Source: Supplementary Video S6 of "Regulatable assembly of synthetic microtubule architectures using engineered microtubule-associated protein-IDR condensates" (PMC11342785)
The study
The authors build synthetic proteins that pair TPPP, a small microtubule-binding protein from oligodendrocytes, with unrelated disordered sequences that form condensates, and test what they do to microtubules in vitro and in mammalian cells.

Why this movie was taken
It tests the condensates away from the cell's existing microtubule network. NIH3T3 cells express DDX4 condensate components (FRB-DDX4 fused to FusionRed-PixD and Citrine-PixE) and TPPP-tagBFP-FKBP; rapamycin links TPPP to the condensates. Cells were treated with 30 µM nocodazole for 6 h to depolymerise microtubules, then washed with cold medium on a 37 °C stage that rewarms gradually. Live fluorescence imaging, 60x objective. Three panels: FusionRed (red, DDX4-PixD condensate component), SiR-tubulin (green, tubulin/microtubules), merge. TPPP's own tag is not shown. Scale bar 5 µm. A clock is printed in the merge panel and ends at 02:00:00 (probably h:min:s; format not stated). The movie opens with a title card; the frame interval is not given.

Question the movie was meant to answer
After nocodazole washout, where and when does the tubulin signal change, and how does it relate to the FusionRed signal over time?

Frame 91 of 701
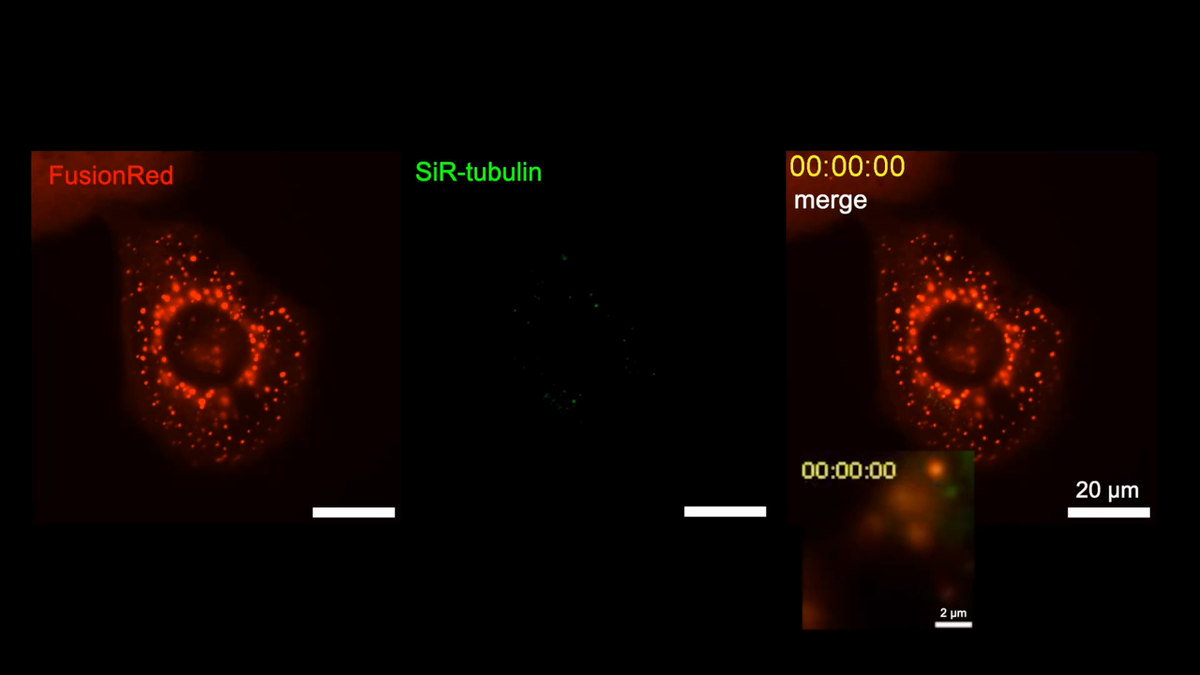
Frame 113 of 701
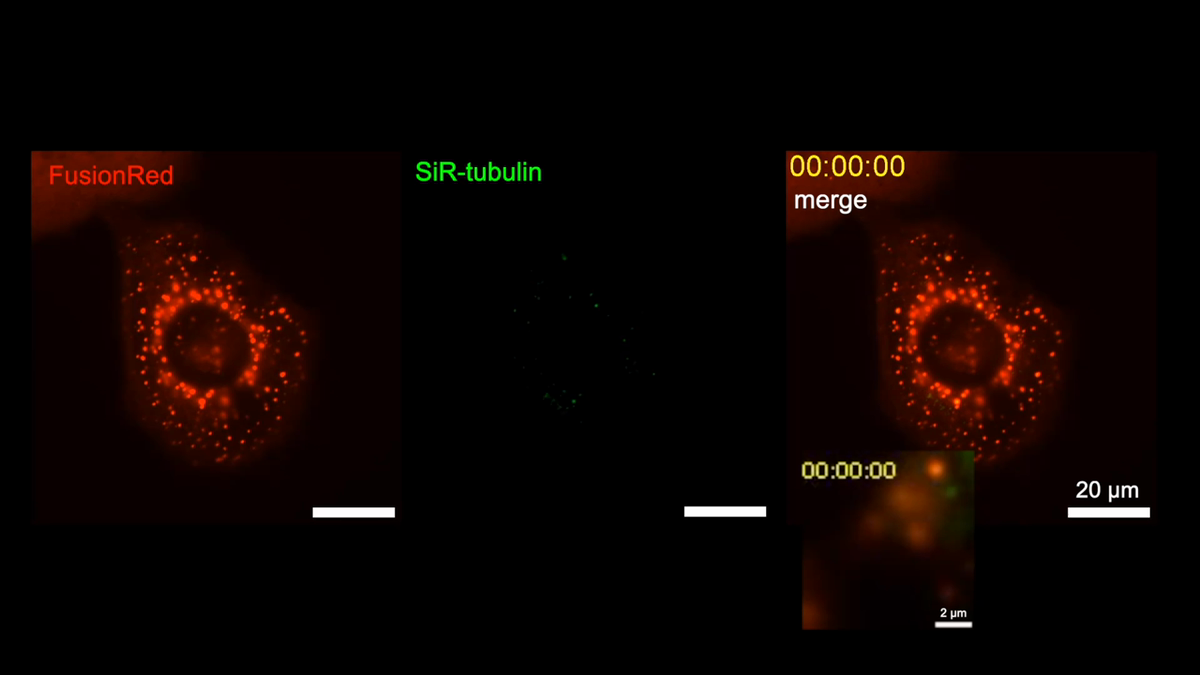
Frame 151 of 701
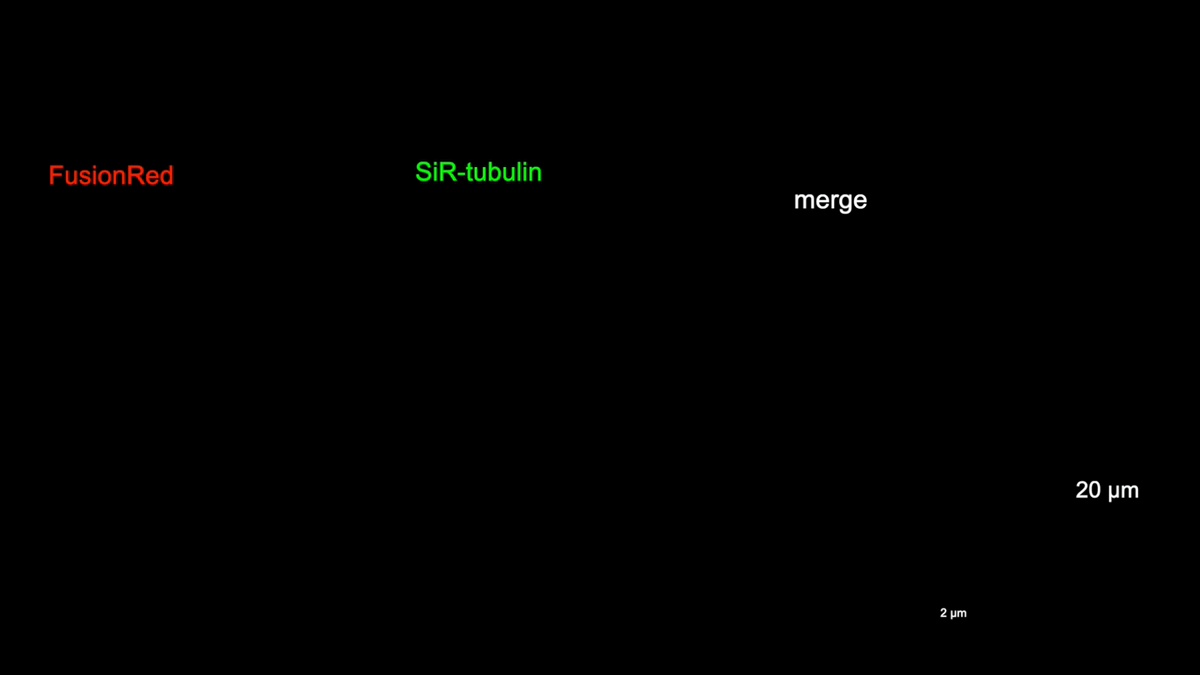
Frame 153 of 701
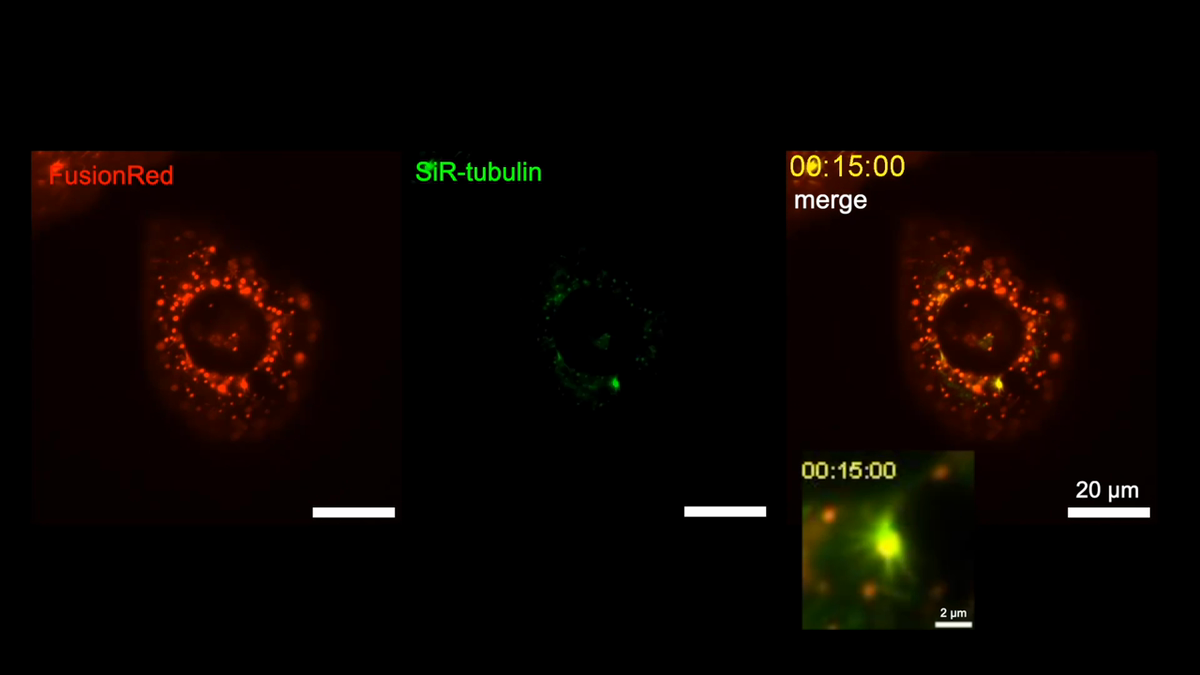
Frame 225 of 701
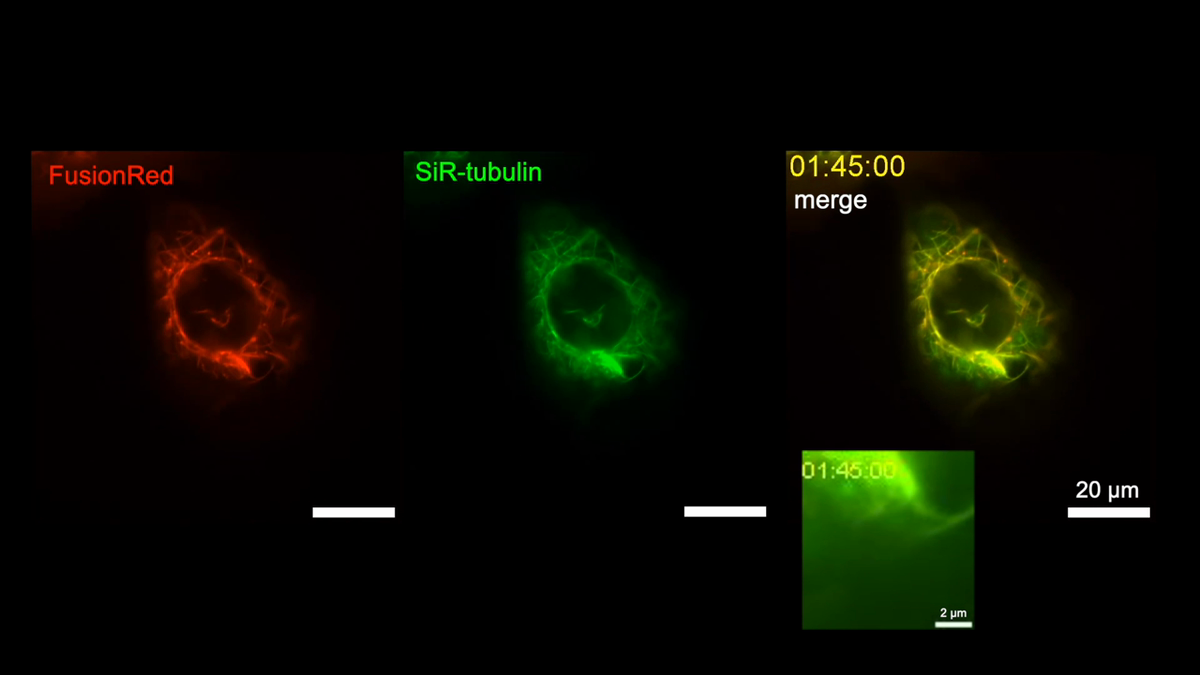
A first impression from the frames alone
Condensate cluster in the nuclear area becomes a small microtubule-like array that persists for about 19 h and may lie inside the nucleus. Seen: at clock zero a weak DDX4-PixD cluster already lies within the dark nuclear outline. By 00:15 it is one of the earliest places to gain SiR-tubulin. By 01:45 it has sharpened into a few short, forked bundles. These stay fairly crisp when the perinuclear ring is also in focus, move with the ring as the cell shifts, and are still visible at 19:15 without joining the cage. Known: DDX4 condensates can form in nuclei, and interphase nuclei normally exclude microtubules. Inference: TPPP-loaded condensate and some tubulin may have been trapped in the nucleus, for example by leakage or by mitotic slippage during nocodazole, and assembled there away from the centrosome and most motors. That would be a cleaner test of condensate-driven assembly than the cytoplasm. The simpler alternative is a bundle pressed onto the upper or lower nuclear surface or lying in a nuclear groove.

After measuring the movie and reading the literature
Long-lived microtubule-like bundle over one nucleus
In the one whole cell shown after nocodazole washout, a patch of tubulin and synthetic condensate seen within the nuclear outline sharpens into a hooked microtubule-like bundle that can be followed for about 19 hours; the movie cannot show whether it lies inside the nucleus, and a position on or in a fold of its surface is more likely.

The deciding tests (z-stack, DNA dye, lamin marker, tubulin antibody) cannot be run on this movie, so where the structure lies is untested. What is seen is 1 array in 1 of 1 whole cell, in 1 movie; none of 4 other movies repeats the washout.

The structure is real. A dim group of condensate droplets lies inside the dark nuclear outline at time zero, shows tubulin signal at 15 min, and from 1 h is a small hook or triangle with a side arm. It can be followed to about 19 h, with condensate signal 1.7-3.5 times its surroundings. It stays within the ring by eye, though my tracking reference was too crude to show rigid co-movement.

Two details change. Supplementary Figure 6a shows the triangular tubulin patch already at 0 s; the movie's green channel is clipped there, so its apparent early gain is partly display. And the array is not clearly separate from the cage: around frames 265-281 an arm seems to reach it. My path test could not separate that from chance, and at 217-241 it found gaps, as an isolated array would give.

Is it inside the nucleus? The main argument was crispness beside an in-focus ring. Widths do match (inner medians 0.74-1.36 um, outer 0.99-1.17). But in S4, without nocodazole, microtubules crossing the nuclear area also look crisp with the ring. That control is thin: 7, 16 and 0 measured points. Crispness therefore does not decide.

At time zero most of the nuclear area is poor in tubulin dye except for a compact patch about as bright as cytoplasm, with droplets and a fainter second strip, and bright field shows round bodies in or over the nucleus. I infer a cytoplasm-filled dent (45%) or the plain nuclear surface (30%). Against this, no fold is visible and a tubulin-loaded nuclear condensate would look the same. I put truly nuclear at 15%, other nuclear bodies 7%, artefact 3%. Cause and mechanism, including nucleation by the condensate here, are untested.

The paper shows the structure unmarked in Supplementary Figure 6, and the passages I read discuss hubs and nests. The nearest paper opened, PMC12863304, reports drug-induced microtubule bundles pressed on the nuclear envelope; trapped non-microtubule nuclear tubulin is also known (PMC9190298). What is left as new is one undescribed, isolated, long-lived condensate-associated array of unknown depth.

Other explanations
1) Truly intranuclear array from trapped tubulin and condensate, 15%. For: alpha-betaII tubulin can be trapped in nuclei at envelope reassembly (PMC9190298); tubulin is exported from nuclei (PMC6451007); the nucleus is large, about 22 um by eye from checks, compatible with slippage; array stays in the outline. Against: most of the nuclear area is SiR-poor at 0 s; slippage not seen. 2) Flat bundle on the upper or lower nuclear surface without a fold, 30% (counted in the 75%). For: S4. Against: compact early patch. 3) Nucleoli or other nuclear bodies, or SiR dye stickiness, 7%. For: bright-field bodies roughly near the patch. Against: thin branched filaments in both channels later. 4) Bleed-through or compression, 3%. Against: channel patterns differ at 153; seen across many time points.

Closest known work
Nearest opened: PMC12863304 (passages), paclitaxel microtubule-vimentin bundles ringing and closely apposed to the nuclear envelope; same surface bundling, different trigger and no condensate. PMC9190298 (passages): nuclear betaII-tubulin in non-microtubule form, trapped at envelope reassembly, nuclear also in nocodazole; no filaments. PMC6451007 (passages): CRM1 export of nuclear tubulin. PMC11342785 (source, opened): same structure displayed, not described. Abstracts only: PMC9243388 and PMC5547041 (nuclear envelope invaginations), PMC13672370 (soft nuclei after mitotic slippage deformed by microtubules). Left as new: one undescribed, isolated condensate-associated array within a nuclear outline lasting about 19 h, position unknown. Searches covered titles and abstracts only.

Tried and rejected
Sharpness as evidence of depth inside the nucleus: widths match, but over-nucleus filaments in S4 are also sharp (n=7, 16 and 0 inner points, so weak). Automated cage-connection test: inconclusive, null paths score nearly as well. Fill of the early patch in movie green: clipped to zero at frame 91, so replaced by reading Supplementary Figure 6 by eye. Ring tracking: crude reference, offset drifts about 20 px between 217 and 241, so rigid co-movement not shown. Bright-field overlay: panels offset, by eye only.

